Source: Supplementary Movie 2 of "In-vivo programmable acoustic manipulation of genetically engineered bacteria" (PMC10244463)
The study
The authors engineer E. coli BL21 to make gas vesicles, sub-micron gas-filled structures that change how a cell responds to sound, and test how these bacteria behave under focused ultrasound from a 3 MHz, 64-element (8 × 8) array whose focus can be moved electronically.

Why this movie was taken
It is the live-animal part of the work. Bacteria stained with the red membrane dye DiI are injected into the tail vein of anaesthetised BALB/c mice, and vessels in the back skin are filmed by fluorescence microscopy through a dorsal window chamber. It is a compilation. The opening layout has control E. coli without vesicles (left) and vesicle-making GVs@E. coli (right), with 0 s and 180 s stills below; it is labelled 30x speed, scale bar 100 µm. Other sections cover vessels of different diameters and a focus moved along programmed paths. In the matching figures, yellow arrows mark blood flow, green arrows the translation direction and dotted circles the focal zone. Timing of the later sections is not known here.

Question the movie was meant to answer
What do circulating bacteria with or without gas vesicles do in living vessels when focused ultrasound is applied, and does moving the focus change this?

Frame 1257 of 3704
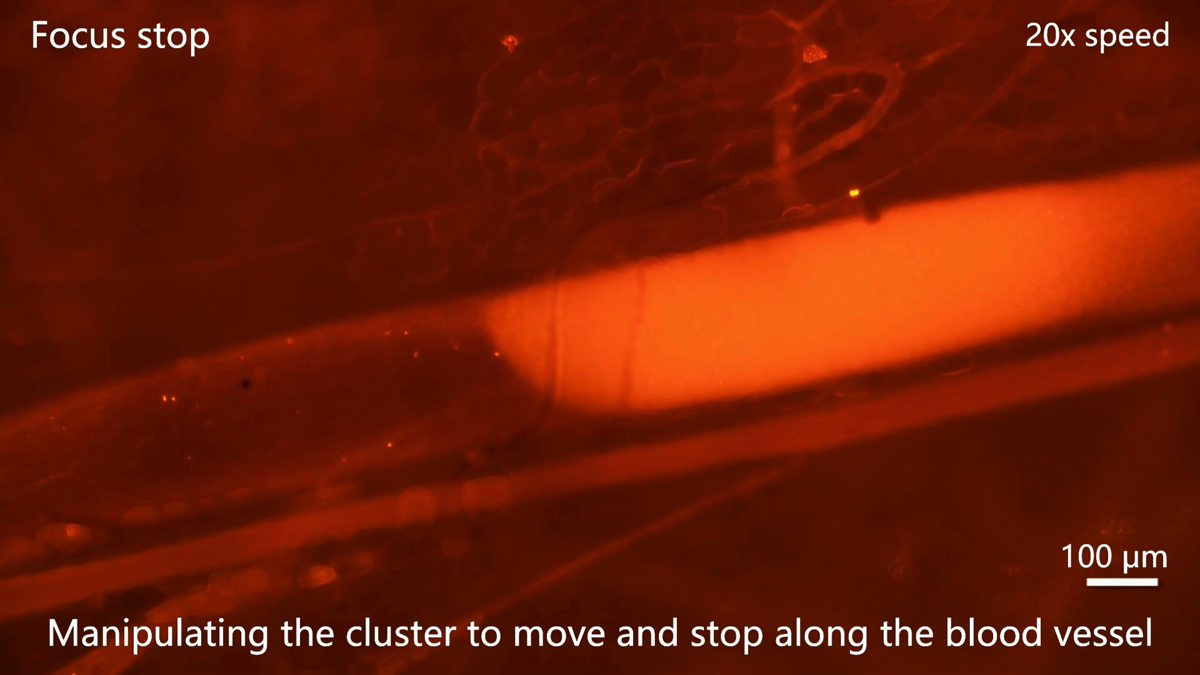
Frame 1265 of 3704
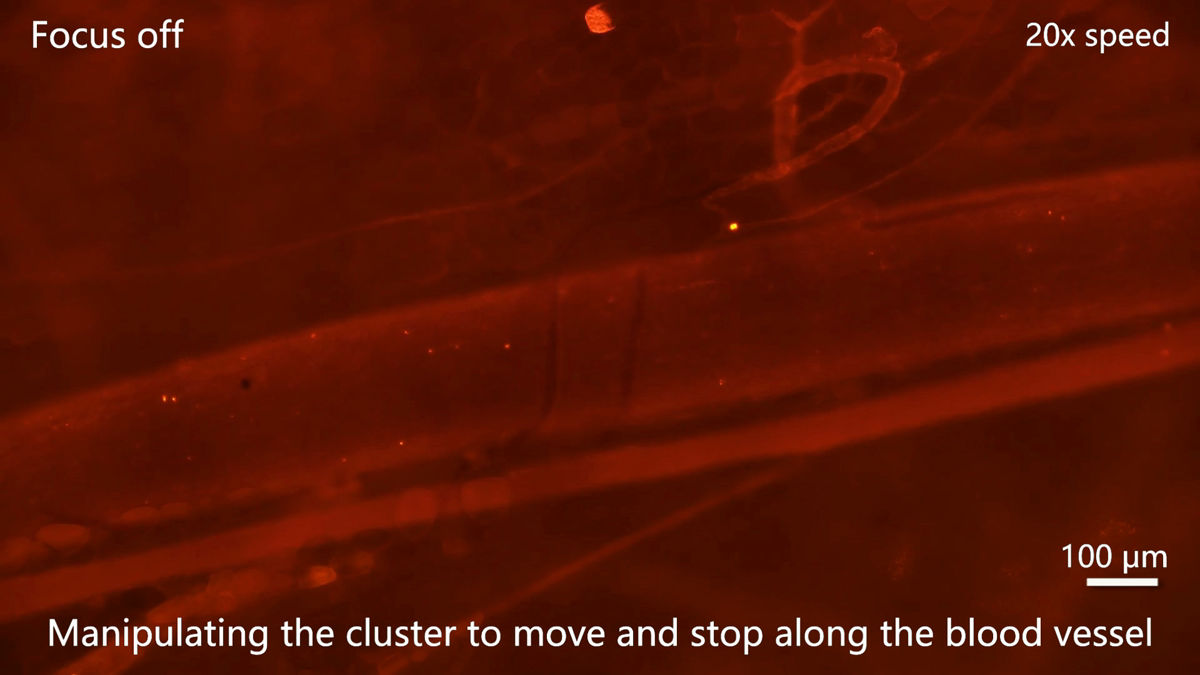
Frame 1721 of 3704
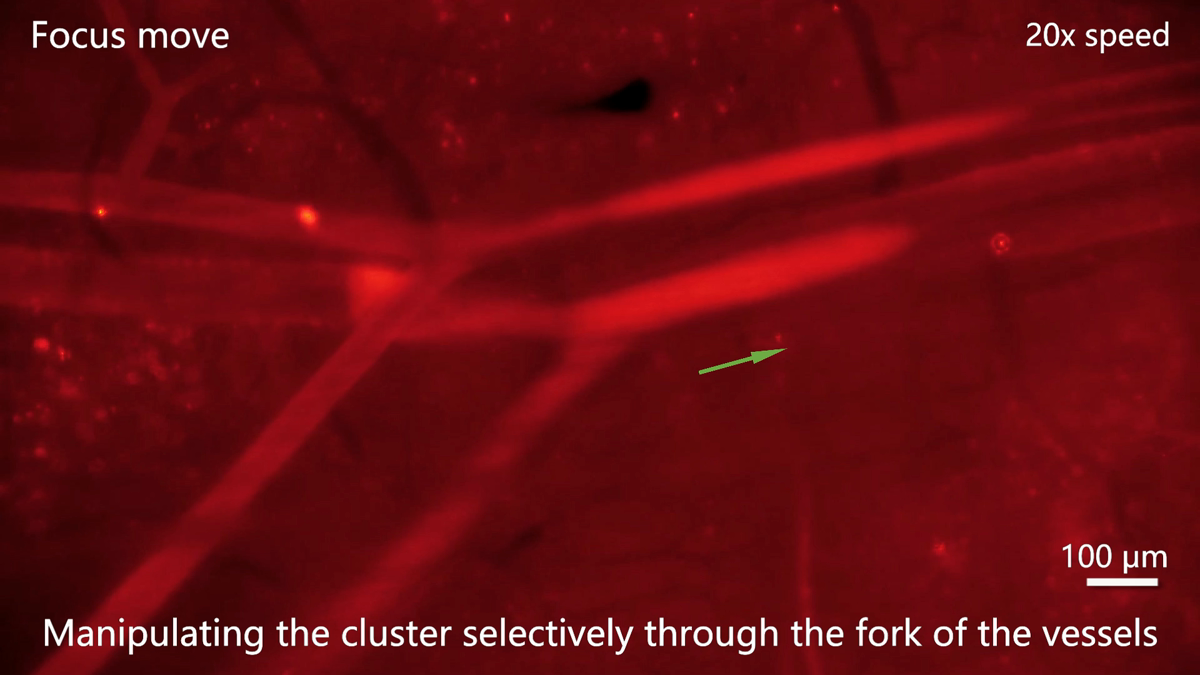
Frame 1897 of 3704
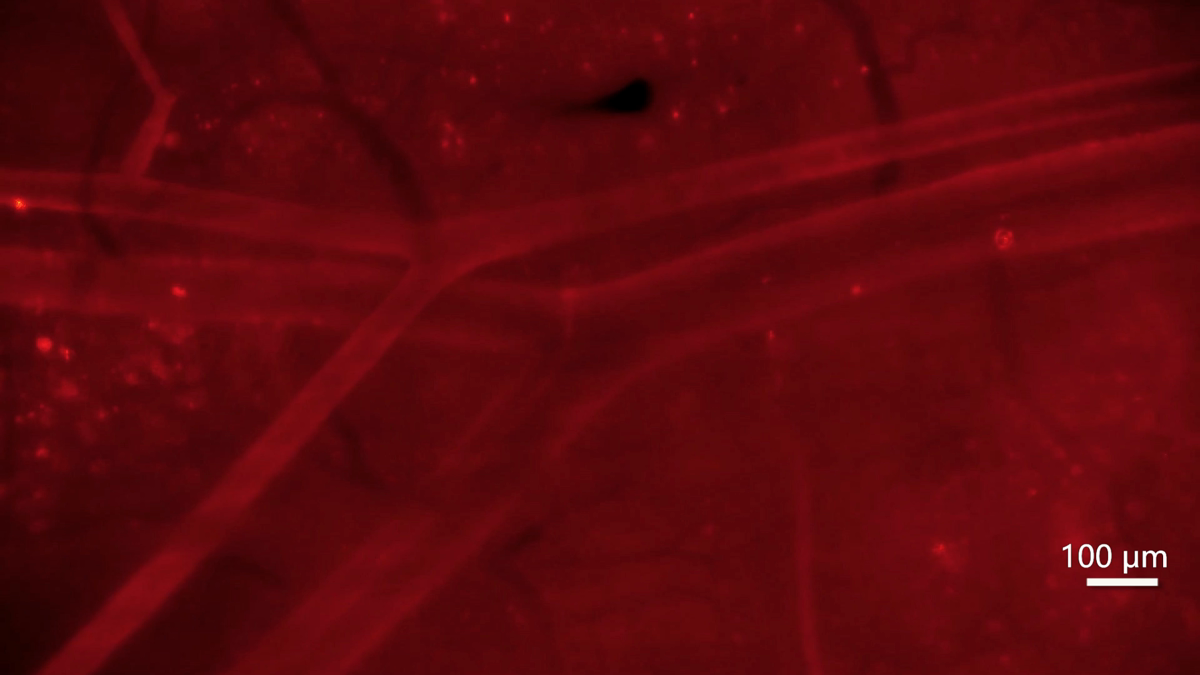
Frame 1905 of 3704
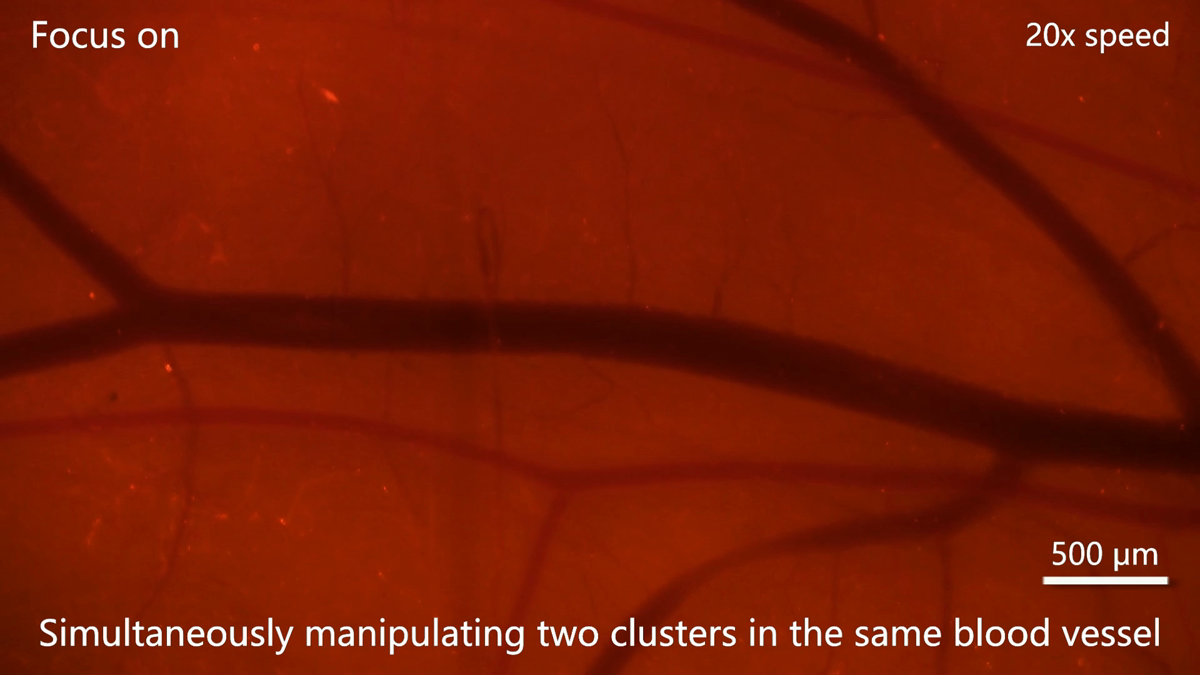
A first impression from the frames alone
Bacteria return to two separate holding sites about one wavelength apart, and the trunk site ignores the commanded path. Seen: in frames 1537, 1639 and 1845 a compact trunk plug lies beside the fork and a second plug lies in the straight branch, with centres roughly 0.47-0.56 mm apart. The trunk plug stays near the fork while the arrow points left, down the angled branch, or back toward the fork. Established: the wavelength at 3 MHz in tissue is about 0.5 mm, and focused arrays can have secondary lobes. Inference: steering may create a main trap plus a lobe or standing-wave trap. Alternatively, the confluence may hydrodynamically stabilise cells because flow slows or meets there. The fainter second segment in the 110 µm vessel (frame 617) and the two-step pale patches in the opening branch could be related. This could explain why steering is only partly selective.

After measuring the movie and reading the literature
One ultrasound spot traps bacteria in two veins
In this one recording the two bacterial plugs beside a vein fork are not fixed sound traps one wavelength apart: they fit one wide ultrasound focus lying over two merging veins, and their outer ends move when the focus moves.

Two bright plugs of gas-vesicle bacteria do lie on either side of this vein fork. Both are present in 43 of 67 sampled frames of steering. That part stands. The idea that they are fixed sites one wavelength apart does not.

What would settle the cause cannot be run here: a pressure map of the steered beam, another frequency, flow speeds, or a second animal. Everything below rests on one recording.

The first reader called one side the trunk. The authors' flow arrows show blood entering from both sides and leaving by the diagonal vessel, and the released cells take that route when the sound stops. Each plug therefore sits in its own feeding vein.

Centre spacing runs from 389 to 597 µm, and only 24 of 43 frames fall within 50 µm of one wavelength. The left plug does not ignore the path. Over six steering legs, both plugs' outer ends moved in the direction expected of one moving focal disc, 12 of 12 slopes. The plug looked fixed because its inner end stays beside a crossing artery; the other plug's inner end stays at the fork.

A single disc predicts the outer ends better than fixed sites: 31 against 39 px error on the left, 41 against 58 px on the right. Treating the plugs as a rigid pair does worst, 59 px. The left gain is modest. Of the five focal circles in Fig. 5b, two match both ends closely, two miss the right end by 59-86 px, and the first fails. The disc wrongly predicts whether the left plug is present in 12 of 67 frames. Those circles are also the authors' drawing.

A side lobe is unlikely. The measured unsteered beam has one peak, the simulated side lobe is about 0.8 mm out, and the plugs are 0.22-0.41 mm from the drawn focus. Still, side-lobe trapping may occur elsewhere: a satellite in the still-liquid movie keeps about 0.70 mm from its main cluster, and Fig. 3b shows it. The vein plugs do not keep such a constant distance. The moving-stage fork, where flow diverges, showed one cluster at a time.

Seen: two plugs, moving outer ends, fixed inner ends. Inferred: capture near the upstream rim and washout at the fork. The paper already shows the plugs and says cells gather where focus and vessel meet. What remains is a small clarification: here the steered 'cluster' is often two, one per feeding vein.

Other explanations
1. Main trap plus side lobe: 0.07. For: the simulated field has side lobes (about 16% of the colour scale near 0.8 mm) and Movie 1 has a satellite cluster, so lobe trapping can happen in still liquid. Against: the plugs lie 0.22-0.41 mm from the drawn focus; the satellite keeps 692-718 µm from the main cluster (9 of 9 measured frames from 961) whereas plug spacing varies over 389-597 µm; a rigid pair is the worst predictor (59.0 px); the measured unsteered beam shows no side lobe.
2. Standing-wave sites one wavelength apart: 0.03. Against: spacing varies, outer edges follow steering, no fixed-period banding seen (by eye only). Not tested by frequency.
3. Flow alone at the confluence: 0.05. Against: plugs form with focus on, clear at focus off, and the trunk plug leaves twice when the focus is right. For a part: inner edges stay at the fork and artery, so flow or anatomy may set them.
4. Artery shadow as the gap: partial. Signal is negative at x about 390-450 where the artery crosses, but also near zero at 466-514, so not all of the gap.
5. Unknown mixture: 0.05.
Related hints: the second segment in the 110 µm vessel is downstream and inside the drawn focal circle; the pale patches in the opening branch were not measured.

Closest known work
PMC10244463 (source, opened) is nearest: Fig. 5b already shows both plugs with the focal circle. Left as new: only the measurement that outer ends move with the focus while inner ends stay fixed.
PMC10658455 (opened, passages): nearest other paper; one focused beam holds hollow particles against flow and moves them in a bifurcated channel, trapping zone drawn as a circle. Differs: in vitro, particles, not two merging veins.
PMC10514062 (opened, passages): microbubble swarms at vessel walls in mouse brain, guided through branches by several transducers; no single focus over a confluence.
PMC9946353 (opened, passages): gas-vesicle E. coli gathered and moved at a 40 MHz focus, no blood flow.
PMC7877394 (opened, one passage): array tweezers, avoids secondary nodes along the z axis; not in vessels.

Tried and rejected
Constant one-wavelength spacing (24 of 43 frames within 450-550 µm). Fixed trunk site. Side lobe as trunk trap, with Movie 1's satellite as a comparison. Rigid pair. Drift and saturation. Artery shadow as the whole gap. Disc radii 270 and 320 px and lags of 7 and 14 frames: correlations 0.85-0.93, so the radius is not pinned down by correlation. Solving the focal centre from both edges failed where the chord exceeded the circle diameter.

